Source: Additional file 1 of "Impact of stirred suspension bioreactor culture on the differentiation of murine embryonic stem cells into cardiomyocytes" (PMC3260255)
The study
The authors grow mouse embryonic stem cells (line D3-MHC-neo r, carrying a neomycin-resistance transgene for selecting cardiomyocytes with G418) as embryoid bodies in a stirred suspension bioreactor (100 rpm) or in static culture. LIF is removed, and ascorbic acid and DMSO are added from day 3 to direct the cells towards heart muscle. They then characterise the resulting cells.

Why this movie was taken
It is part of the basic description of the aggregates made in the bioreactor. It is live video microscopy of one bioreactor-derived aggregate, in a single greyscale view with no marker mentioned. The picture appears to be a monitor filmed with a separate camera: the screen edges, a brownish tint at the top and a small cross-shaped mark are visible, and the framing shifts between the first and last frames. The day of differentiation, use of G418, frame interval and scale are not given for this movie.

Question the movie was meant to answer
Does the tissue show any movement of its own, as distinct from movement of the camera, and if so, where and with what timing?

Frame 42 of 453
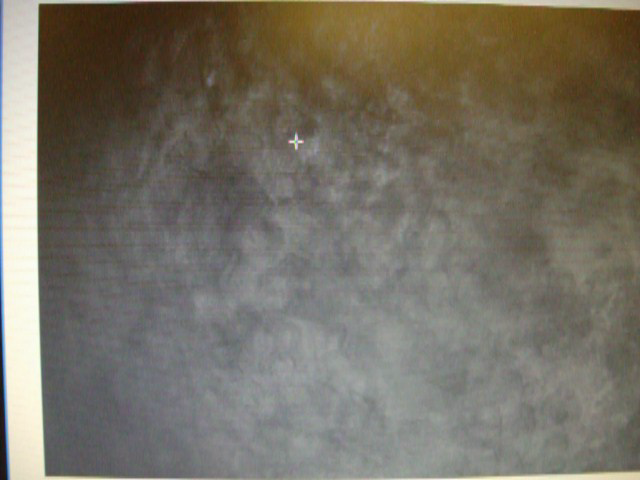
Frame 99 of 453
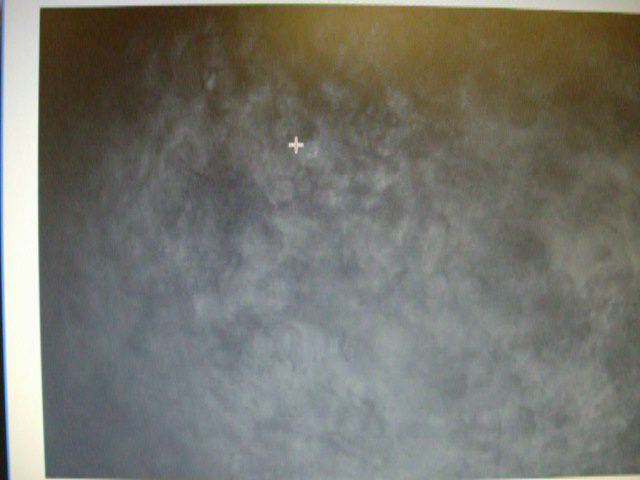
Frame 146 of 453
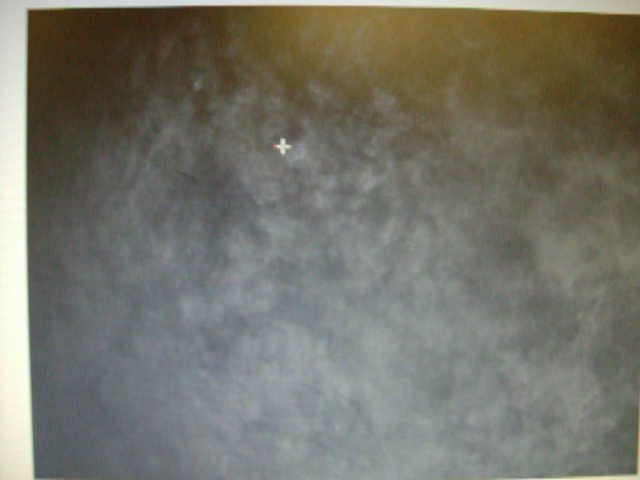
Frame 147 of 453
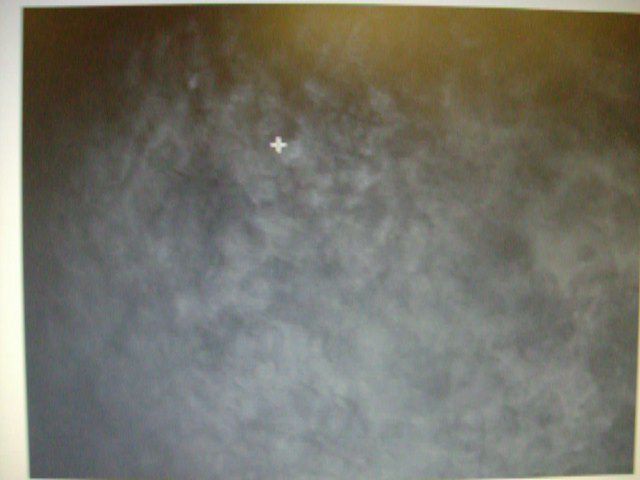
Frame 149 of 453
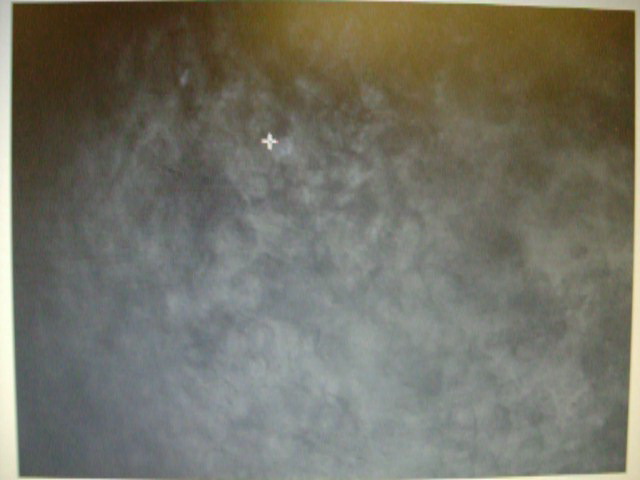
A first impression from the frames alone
Long pauses are about twice the doublet interval, as if every other beat of a faster pacemaker were dropped. Seen: the beat list gives six doublet intervals (15, 18, 17, 16, 15, 17 frames; mean about 16.3) and nine pauses (35, 34, 35, 34, 31, 32, 27, 33, 32; mean about 32.6), a ratio very close to 2. Known: a steady pacemaker with intermittent exit block or 2:1 conduction failure produces pauses near a whole multiple of its period. Inference: a hidden source may fire about every 16-17 frames while some impulses fail to reach the contracting tissue. The notes offered conduction block only in general terms and did not report this ratio. The 27-frame pause before 340 does not fit, so a drop in phase, a reset or a different mechanism must be allowed. Beat times are read to about one frame and the sample is small.

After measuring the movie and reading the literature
Pauses near twice pair gap; dropped beats unproven
In one mouse stem-cell heart aggregate, seven of nine pauses last close to twice the average gap inside a pair of beats, but four shorter gaps inside two triplets and one short pause do not fit a steady hidden clock, so dropped beats are not supported and cannot be ruled out from movement alone.

Measurements against the finding come first. The reader's list leaves out four of nineteen intervals, all inside two triplets (frames 5-14-25 and 109-119-130). They last 9.4-10.8 frames and do not fit a clock of 16-17 frames; neither does one of the nine pauses, 26.4 frames. With every interval included, the beats fit a fixed lattice (p=0.27, 0.49) or a slowly drifting one (p=0.29-0.58) no better than chance. The drifting-lattice test is the one the reader asked for.

Measurements for it are also real. The tissue truly beats: twenty contractions move it relative to the monitor's cross, while the left strip moves much less. For the intervals listed the arithmetic is right: pauses average 32.4 frames, doublet gaps 16.6, ratio 1.95 (1.81-2.09), and seven of nine pauses lie within two frames of twice the mean doublet gap. If the triplets are removed, the ratio is closer to two than a free ratio would give (p=0.007-0.048), though the shuffling test still fails (0.07-0.13). That removal is post hoc.

Two arguments that seemed to refute a hidden clock are weaker than they looked. Pauses are similar after triplets, doublets and singles, but a constant clock and a constant pause predict them equally well (errors 2.7 and 2.9 frames). All nine pause middles are still, but an injected movement of about 2 px escaped detection in nine of nine, while 4.4 px was found in nine of nine. A blocked source need not move tissue in any case.

The simplest description of this one aggregate is therefore grouped beating with similar pauses, perhaps a slow pacemaker reset by early extra beats. A dropped-beat clock is less likely but not excluded. The cause is untested; voltage or calcium imaging would be needed and is not available.

Three weak events at 224, 303 and 427 were not in the finding. They occur in three of three doublets with a reduced second beat and none of three with a full one, noticed after the fact (1/20). They may be incomplete middle beats of triplets, but the direction test failed its control, and rebound or camera effects remain possible.

The paper counts beats per minute and calls beating rhythmic; no intervals appear in the passages or the two beating figures read. Irregular beating of murine ES-derived cells is published, with block sought and not found, as is resetting of spheroids. There is no second movie.

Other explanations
1. Hidden pacemaker of about 16.5 frames with exit block or 2:1 failure (the reader's idea). For: ratio 1.95; 7 of 9 pauses near twice the doublet gap; free-ratio p=0.007-0.048 without triplets. Against: 4 of 4 triplet gaps and 1 of 9 pauses misfit; no lattice in all intervals (p=0.27-0.58); shuffling test not passed even without triplets (0.07-0.13). Mid-pause silence does not decide: block predicts a still tissue, and motion under about 2 px is below detection. Likelihood 0.17; would rise if the triplets have a separate cause.
2. Faster hidden source (8-10 frames) with several failed beats. For: triplet gaps and weak events at 6-7 frames. Against: intervals are not clean multiples of 10.2; a period near 8 fits many numbers trivially. Likelihood 0.07.
3. Two competing centres (parasystole). For: variable gaps. Against: no second motion pattern was shown; not properly testable with 20 beats. Likelihood 0.1.
4. Camera or monitor artefact. Against for the 20 beats: tissue moves relative to the cross, the left strip moves much less, and the jump at 146-149 gives no beat. Below 0.02. For the three weak events about 0.25: their direction test failed its control (rest frame 249 falsely projects 0.69; frame 224 does not align with a beat, cosine -0.15), and control strip rises to 9 SD at 303. Elastic rebound is also possible, although equally large beats at 60, 75, 265, 340 and 388 lack it.

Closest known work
Nearest, opened: PMC4736407. Murine ES-cell cardiomyocytes cocultured with adult fibroblasts beat highly irregularly (interval CV 40.5%); Poincare plots were used to look for propagation block and none was found. Same question; differs in coculture, electrode recording and absence of a described group pattern. What is left as new is only the interval pattern in this single aggregate.
Others opened: PMC8802108, human stem-cell cardiac bodies with aminophylline, tachycardia-like episodes alternating with pauses; drug-treated. PMC12900431, human cardiomyocyte spheroids reset by imposed stimuli and a parasystole model; makes reset an ordinary mechanism. PMC8178324, two joined clusters took an interval over twice that of the smaller; a stable rate change, not dropped beats. PMC8920264, pacemaker shifts in 2D cultures. PMC6773847 and PMC3883750, beat variability and calcium-driven activity; no matching pattern found.
Older reports of action-potential propagation failure in ES-derived cardiomyocytes are recalled, not opened: a lead only.

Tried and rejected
Whole-frame difference: camera dominated. Leftward-pull trace: polluted by tilt, found only 3 beats above threshold; replaced by decorrelation from local rest images. Dense optical flow for the direction of weak events: control frame failed. Periods of 8.3, 10.2 and 16.3 frames: none fits all intervals convincingly. Uniform-interval null (p=0.0005 without triplets): not used, since any two tight clusters beat it. Mid-pause silence as evidence against a hidden clock: withdrawn after the injection test. Pause independent of the preceding gap as evidence against a constant clock: withdrawn, since both predict it equally.

